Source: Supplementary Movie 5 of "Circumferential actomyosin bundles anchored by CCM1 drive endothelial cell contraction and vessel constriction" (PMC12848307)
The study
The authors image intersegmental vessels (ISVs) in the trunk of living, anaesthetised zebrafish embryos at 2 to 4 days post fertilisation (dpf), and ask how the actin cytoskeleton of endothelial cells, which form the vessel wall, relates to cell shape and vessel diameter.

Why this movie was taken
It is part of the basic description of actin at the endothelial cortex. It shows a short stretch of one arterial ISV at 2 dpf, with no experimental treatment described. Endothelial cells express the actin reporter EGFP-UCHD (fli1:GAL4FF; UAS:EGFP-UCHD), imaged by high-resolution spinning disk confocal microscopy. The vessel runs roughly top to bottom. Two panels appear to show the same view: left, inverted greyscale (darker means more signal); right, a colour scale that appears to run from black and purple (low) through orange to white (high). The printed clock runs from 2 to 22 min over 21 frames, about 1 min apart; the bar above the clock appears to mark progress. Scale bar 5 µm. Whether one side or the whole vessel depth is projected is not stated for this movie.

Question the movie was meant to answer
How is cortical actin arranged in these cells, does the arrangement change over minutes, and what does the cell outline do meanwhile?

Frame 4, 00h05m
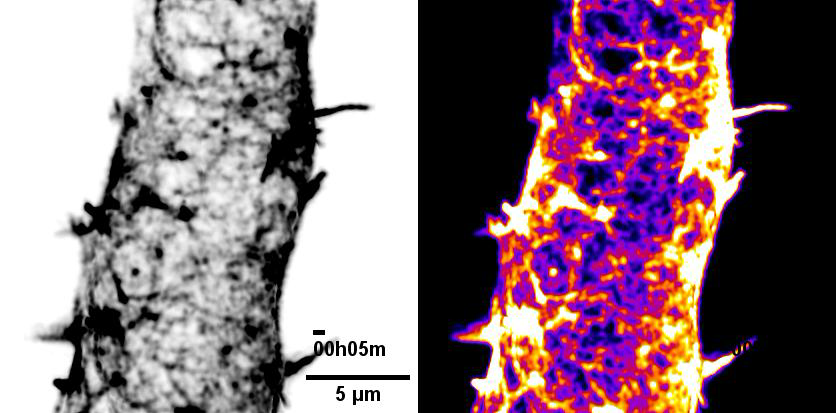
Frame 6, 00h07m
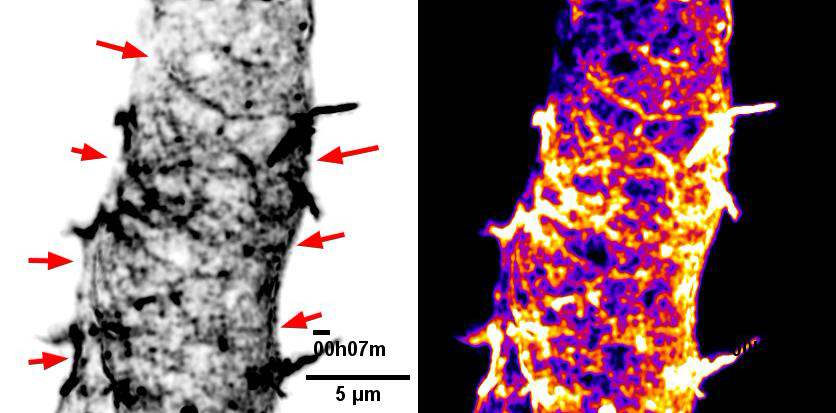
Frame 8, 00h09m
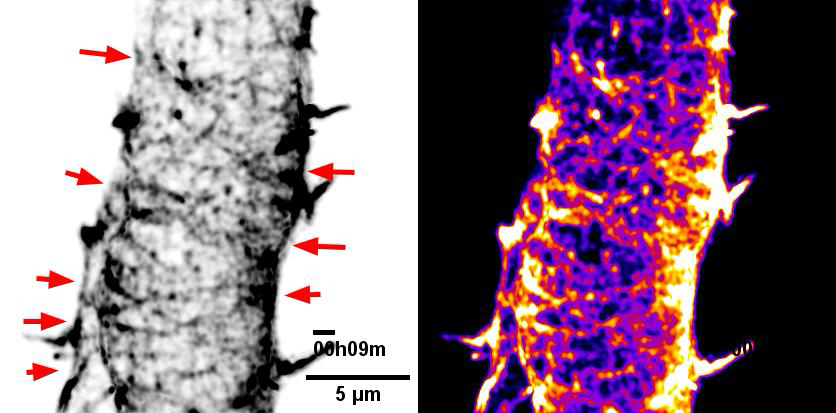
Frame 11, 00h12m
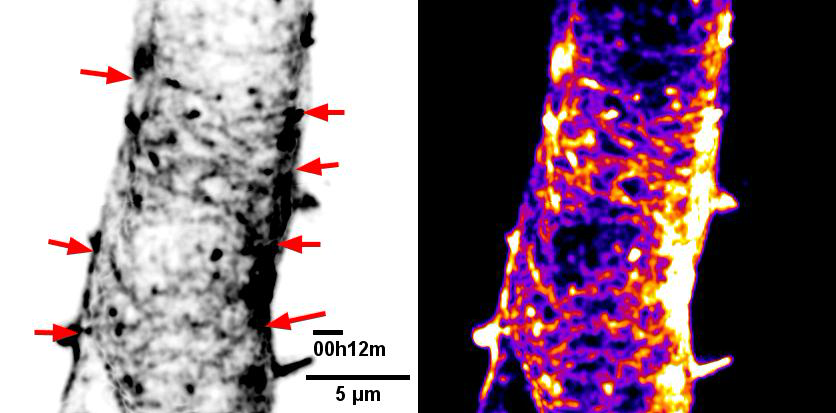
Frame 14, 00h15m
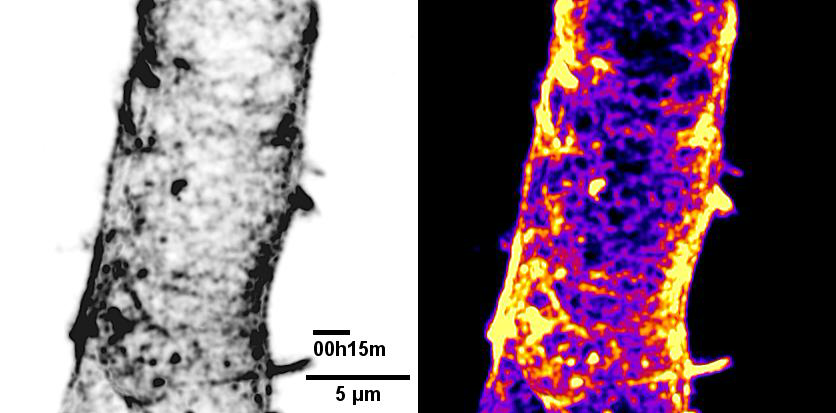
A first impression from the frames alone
Transverse bundles seem to end at filopodium bases. Frames: the sagging strand at 7 min reaches the dense patch at the base of the long filopodium. The nearly straight strand at 13 min meets one flank at an actin-rich spike. At 15 min a fine strand low in the wall points toward the base of the lowest filopodium. The background and the authors' arrows indicate that bundles meet the flank membrane, but the notes do not ask whether the meeting points are protrusion sites. Inference: filopodium roots, perhaps with matrix adhesion, could anchor or seed circumferential bundles, coupling outward protrusions to the cortical ring. With several protrusions in a short stretch, chance alignment is a real alternative.

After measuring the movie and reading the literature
Actin bundles meet filopodia about as by chance
In one short stretch of a young zebrafish vessel, three actin strands do run up to the roots of finger-like protrusions, but across the whole movie strands meet those roots about as often as random placement would give.

The tests that would settle this, z-stack tracing, an adhesion marker and ablation of filopodium bases, cannot be run on these files. What follows is a chance test in one short vessel stretch.

Endothelial cells here carry transverse actin bundles in the cortex and outward filopodia. The first reader asked whether bundles end at filopodium roots. All three examples are visible: at 7 min a strand reaches the patch under the long right filopodium; at 13 min the straight strand points at the stub of a left filopodium; at 15 min a tapering strand aims at the lowest right filopodium. Each does so at one end only. The other end at 7 min fades where there is no protrusion, and at 13 min it enters a dense patch about 2 µm from the nearest filopodium.

Against shifted placement, 33 of 227 strand ends lie within 0.5 µm of a base (expected 27.6, p=0.20), 9 of 70 of the authors' own arrow tips (expected 8.0, p=0.40), and 28 of 98 filopodium-frames have such a strand end (expected 24.0, p=0.23). Ridge signal just inside bases is no higher than elsewhere. The strand-end test detects contacts planted at 20% of bases but not at 10%, so a small real excess could be missed.

Results against my reading: all strand-end counts lean slightly above chance, and one reaches p=0.047 (47 of 148 within 1 µm, expected 35.9), uncorrected and with only about eight lasting filopodia. The tracer missed the 15 min example, and saturated roots blunt the ridge test.

Movie 8, the only other measurable movie, shows no excess (4% of 79 actin strand ends against 9%), though detection there is imperfect. In Movies 6 and 7 bundles mostly meet junctions or smooth membrane. Supplementary Fig. 4c shows filopodia-rich vessels with longitudinal actin, so filopodia do not suffice for circumferential bundles.

My reading is chance meeting between recurrent bundles and conspicuous landmarks. Rootlets running inward, or superimposed depths in a half-stack projection, may tighten some meetings; neither was tested.

The paper reports bundles anchored to membrane or junctions, with Krit1 at junctions, and models anchored boundary filaments. Filopodia are visible in Fig. 4c but absent from its schematics and from the text searched. The nearest paper opened shows filopodia turning into contractile arcs in crawling melanoma cells, so even a positive result would extend a known coupling.

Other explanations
1. Filopodial rootlets: the core bundle of a filopodium continues inward 1-2 µm and looks like a strand end (~12%). Seen: frame 14 strand tapers away from the filopodium; thick root in frame 6. Against: no average inward transverse signal at 43 long-filopodium frames, though saturation weakens this.
2. Filopodia anchor or seed circumferential bundles, perhaps by matrix adhesion (~8%). For: the three examples; small positive lean; Fascin1a overexpression raises circumferential actin, though fascin can bundle actin anywhere. Against; Supplementary Fig. 4c shows vessels rich in filopodia with longitudinal actin, so filopodia alone are not sufficient. No adhesion marker found in the paper's text.
3. Projection edge (~5% as sole cause, possibly contributory): Methods and Supplementary Fig. 2 (caption) describe splitting stacks into front and back halves with maximum projection. If used here, a flank 'end' may be a bundle turning out of view, and a root at another depth may be superimposed. Not testable without the z-stack.

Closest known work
Nearest opened: PMC2910478 (passages). In crawling B16F1 melanoma cells lateral filopodia gather myosin II at a knob at their base and become actin arcs; filopodia are called initiation sites for adhesions. Same: filopodial actin linked to contractile bundles. Differs: cultured cell on laminin, filopodia themselves become the arcs. It cites Nemethova, Auinger and Small 2008 (J Cell Biol), 'filopodia contribute to the construction of contractile bundles in the lamella' (reference only; not retrieved).
Source PMC12848307 (passages and figures opened): same bundles ending at membrane or junction; filopodia not considered.
Abstracts only: PMC4714978 (arcs fuse into stress fibres pulling on focal adhesions), PMC7877910 (stress fibres arising from cortex without precursors), PMC3480364 (endothelial filopodia and stress fibres in mouse retina), PMC11711618 (BMPR2, endothelial filopodia and actomyosin).
Left as new: nothing established. Only the untested in vivo endothelial version of a known coupling would be new.

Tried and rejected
A tracer requiring the traced line itself to reach the flank gave 3 ends, too few; replaced by extrapolating ends up to 3 µm, which adds position error. False protrusion calls on faint left edges (frames 5, 6, 8) removed by hand, and a left stub in frames 12-13 added; the arrow test was rerun with this list. Restricting gaps to 1.5 µm gave 17% of 63 against 12% (p=0.123) or 10% of 29 against 12%. Frames 6-14 only, within 1 µm: 31% of 119 against 22% (p=0.063) and 32% of 82 against 23% (p=0.076). Ridge score is low beside saturated patches (frame 12 right end z -0.41; frame 14 case z 0.86). Authors' arrows might have been placed to avoid filopodia. Movie 8 detection took an arrow for a protrusion once and missed some filopodia.

